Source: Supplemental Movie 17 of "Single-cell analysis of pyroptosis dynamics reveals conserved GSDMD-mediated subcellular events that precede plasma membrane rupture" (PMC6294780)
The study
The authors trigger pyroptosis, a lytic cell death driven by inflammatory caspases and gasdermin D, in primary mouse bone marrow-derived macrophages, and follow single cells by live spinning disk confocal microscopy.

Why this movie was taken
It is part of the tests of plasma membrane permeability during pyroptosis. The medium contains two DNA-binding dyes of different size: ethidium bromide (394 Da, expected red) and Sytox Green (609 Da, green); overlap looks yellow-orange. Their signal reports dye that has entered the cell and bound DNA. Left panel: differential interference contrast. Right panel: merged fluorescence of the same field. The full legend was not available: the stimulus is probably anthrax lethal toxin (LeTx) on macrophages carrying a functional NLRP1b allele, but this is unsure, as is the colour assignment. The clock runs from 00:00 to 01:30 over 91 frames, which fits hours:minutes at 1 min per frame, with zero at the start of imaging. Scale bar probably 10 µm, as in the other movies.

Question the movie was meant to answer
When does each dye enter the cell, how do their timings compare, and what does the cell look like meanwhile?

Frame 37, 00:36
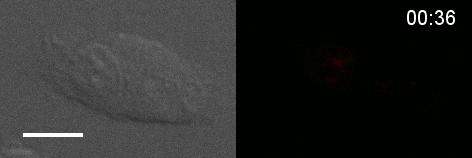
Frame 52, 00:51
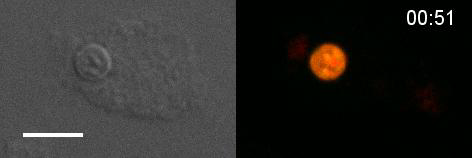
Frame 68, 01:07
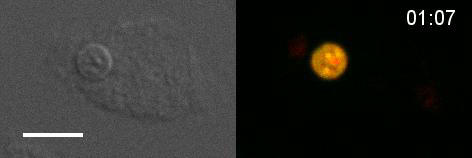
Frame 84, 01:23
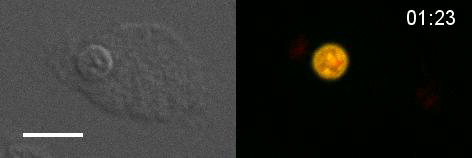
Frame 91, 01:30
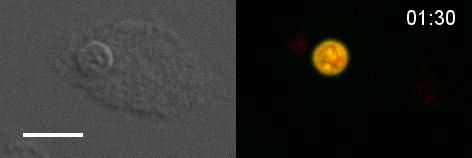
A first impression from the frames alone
Sytox Green appears as ethidium reaches its plateau and rises far more slowly. Seen: nuclear ethidium jumps at 00:37 and looks maximal by about 00:41. Sytox Green becomes detectable at about 00:40-00:41, is half-way near 00:47 and levels off near 01:17. Established: both dyes are much smaller than a full gasdermin D pore, and ethidium absorbs in the range where Sytox Green emits. Inference: the delay need not mean size-selective entry. Ethidium already filling the DNA could block Sytox Green sites or take its energy, so the slow phase could be dye exchange. Small or partial pores and charge selectivity remain possible. The brightest ethidium pixels may be clipped at the display maximum, so the plateau and half-time are uncertain.

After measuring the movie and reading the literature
Green dye fills dying nucleus slower than red
In one macrophage dying by pyroptosis, a small red DNA dye fills the nucleus within about five minutes while a slightly larger green dye starts about three minutes later and takes over half an hour; the green dye also rises slowly in three cells without the red dye, so its slow rise alone does not show that membrane holes sort molecules by size.

As this macrophage ruptures, its nucleus turns into a sharp disc and ethidium jumps into it in the same minute (00:37). Red is near its ceiling by 00:41. Sytox Green follows: a clean disc at 00:41, extrapolated start 00:39, half-way at 00:46-00:47, 90% near 01:05, level by about 01:17. The first reader's description is correct in this one two-dye cell. Red is clipped in up to 10% of nuclear pixels, but its dimmer pixels fill as fast and green is not clipped, so the gap is real.

The paper already reports it. Supplemental Fig. 11 shows this very cell and the mean of 50 cells, with the red lead and the slower green climb. The authors read it as passage by molecular weight.

The reader is right that delay need not mean size selection. But competition with ethidium is not needed for the slow rise: green is slow in 3 of 3 pyroptotic cells opened without ethidium. In Movie 7 the nucleus condenses at 01:39 and green is still rising at 02:57. In Movie 2 it rises through the last 20 frames. In Movie 13 the time constant is 9.8 min by the clock, about equal to this cell. The clocks of Movies 2 and 13 disagree with their legends.

My preferred cause, untested, is scarcity: Sytox Green was at 10 nM, and its nuclear kinetics depend on concentration even in detergent-opened cells. Several measurements go against a pure supply limit. The three Sytox-only cells differ widely in rate; Movie 7 has an accelerating toe; necroptotic Movie 1 brightens within a few frames, though clipped; and the detergent study's slope, taken to 10 nM, would be much slower than seen here. I therefore give it about even odds.

The onset lag of 2.5-3 min stays open. In 0 of 3 Sytox-only cells does green trail the DIC change by more than about two frames, so ethidium competition or quenching, which is real for other DNA dyes, may delay visible green here. Growing pores, charge or a detection limit remain possible. The red decline does not prove displacement, because extranuclear red falls more. PI, larger than Sytox Green, filled one nucleus in about 6 min, at far higher concentration.

Seen: the lag, the roughly sixfold slower rise, slow Sytox alone in three cells. Inferred: cause. The deciding test is both dyes, alone and together at matched concentrations, in pyroptotic and detergent-opened macrophages. The observation is ordinary and published; what remains is a caution about the size argument.

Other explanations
A. Ethidium blocks Sytox sites or takes its energy (the reader's idea). About 20% as main cause of the slow rise; about 60% that it contributes to green brightness or onset. For: other DNA dye pairs lose 11-73% of green on DNA particles; red falls about 15% while green rises; green lags the DIC change more in this cell than in Movies 2 and 13 by the clock (1 two-dye cell against 2). Against: 3 of 3 cells without ethidium rise slowly; DNA is nearly empty at 00:37, when Sytox should bind freely; the red fall stops by about 01:05 and goes with nuclear shrinkage (about 1150 to 1050 px), and two extranuclear red patches fall by about half (39 to 14-20, 9.6 to about 5, fixed boxes), so bleaching or loss could explain it.
B. Size-selective or enlarging pores (authors). About 30% for a real part of the onset lag, about 20% as main cause of the slow rise. For: the mean of 50 cells keeps red ahead (Suppl. Fig. 11b), though I saw no per-cell traces and the SD is large; the accelerating toe in Movie 7 (1 of 3). Against: size is confounded with concentration, charge, affinity and brightness; reported gasdermin pores of 10-20 nm are far larger than the dyes; PI, 668 Da, fills quickly in Movie 15 (1 cell, at 0.5 ug/ml).
C. Charge selectivity: cannot tell, about 10%.
D. Bleed-through, clipping or compression makes the whole gap: about 3%. Compression does limit green detection before 00:40.

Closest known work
Nearest opened: PMC6294780 (source): same cell, same lag and slow rise, read as a molecular-weight order. Nothing new is left in the observation.
PMC5574961 (opened in passages): Sytox Green nuclear kinetics depend on dye concentration and nuclear accumulation, not just uptake, in ultrasound-treated and detergent-permeabilised tumour cells. Same caution; single dye, micromolar, no pyroptosis. What is left is only applying that caution to this experiment.
PMC4425046 (opened in passages): competition and FRET between SYBR Green and SYTOX Orange on DNA particles; other dyes, no cells.
PMC4557362 (opened in passages): Sytox Green has among the lowest off-rates of the mono-intercalators at low salt; purified DNA.
PMC5682879 (abstract only): single-macrophage pyroptosis kinetics; not opened, two-dye comparison unchecked.

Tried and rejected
Bleed-through as source of green: correlation with red near 0 at onset.
Clipping as source of the gap: green is unclipped and the lower red quartile rises equally fast.
Red fall as proof of displacement: extranuclear red falls proportionally more.
Plateau fits to Movies 2 and 7: time constants ran away; still rising at the end.
Necroptosis Movie 1: green goes from absent to over 50% clipped in about 3-4 frames of 3 min. This is not clearly slow, so it does not support a general supply limit; clipping makes the speed uninterpretable.
PI in Movie 15 rises over frames 34-37, about 5-6 min: against a pure size rule, but one cell and a much higher dye concentration.
A first Movie 7 nuclear mask caught clock digits and was redone.
My first version said dye supply was 65% likely and that onset order held 'in 50 cells'; both are narrowed here.

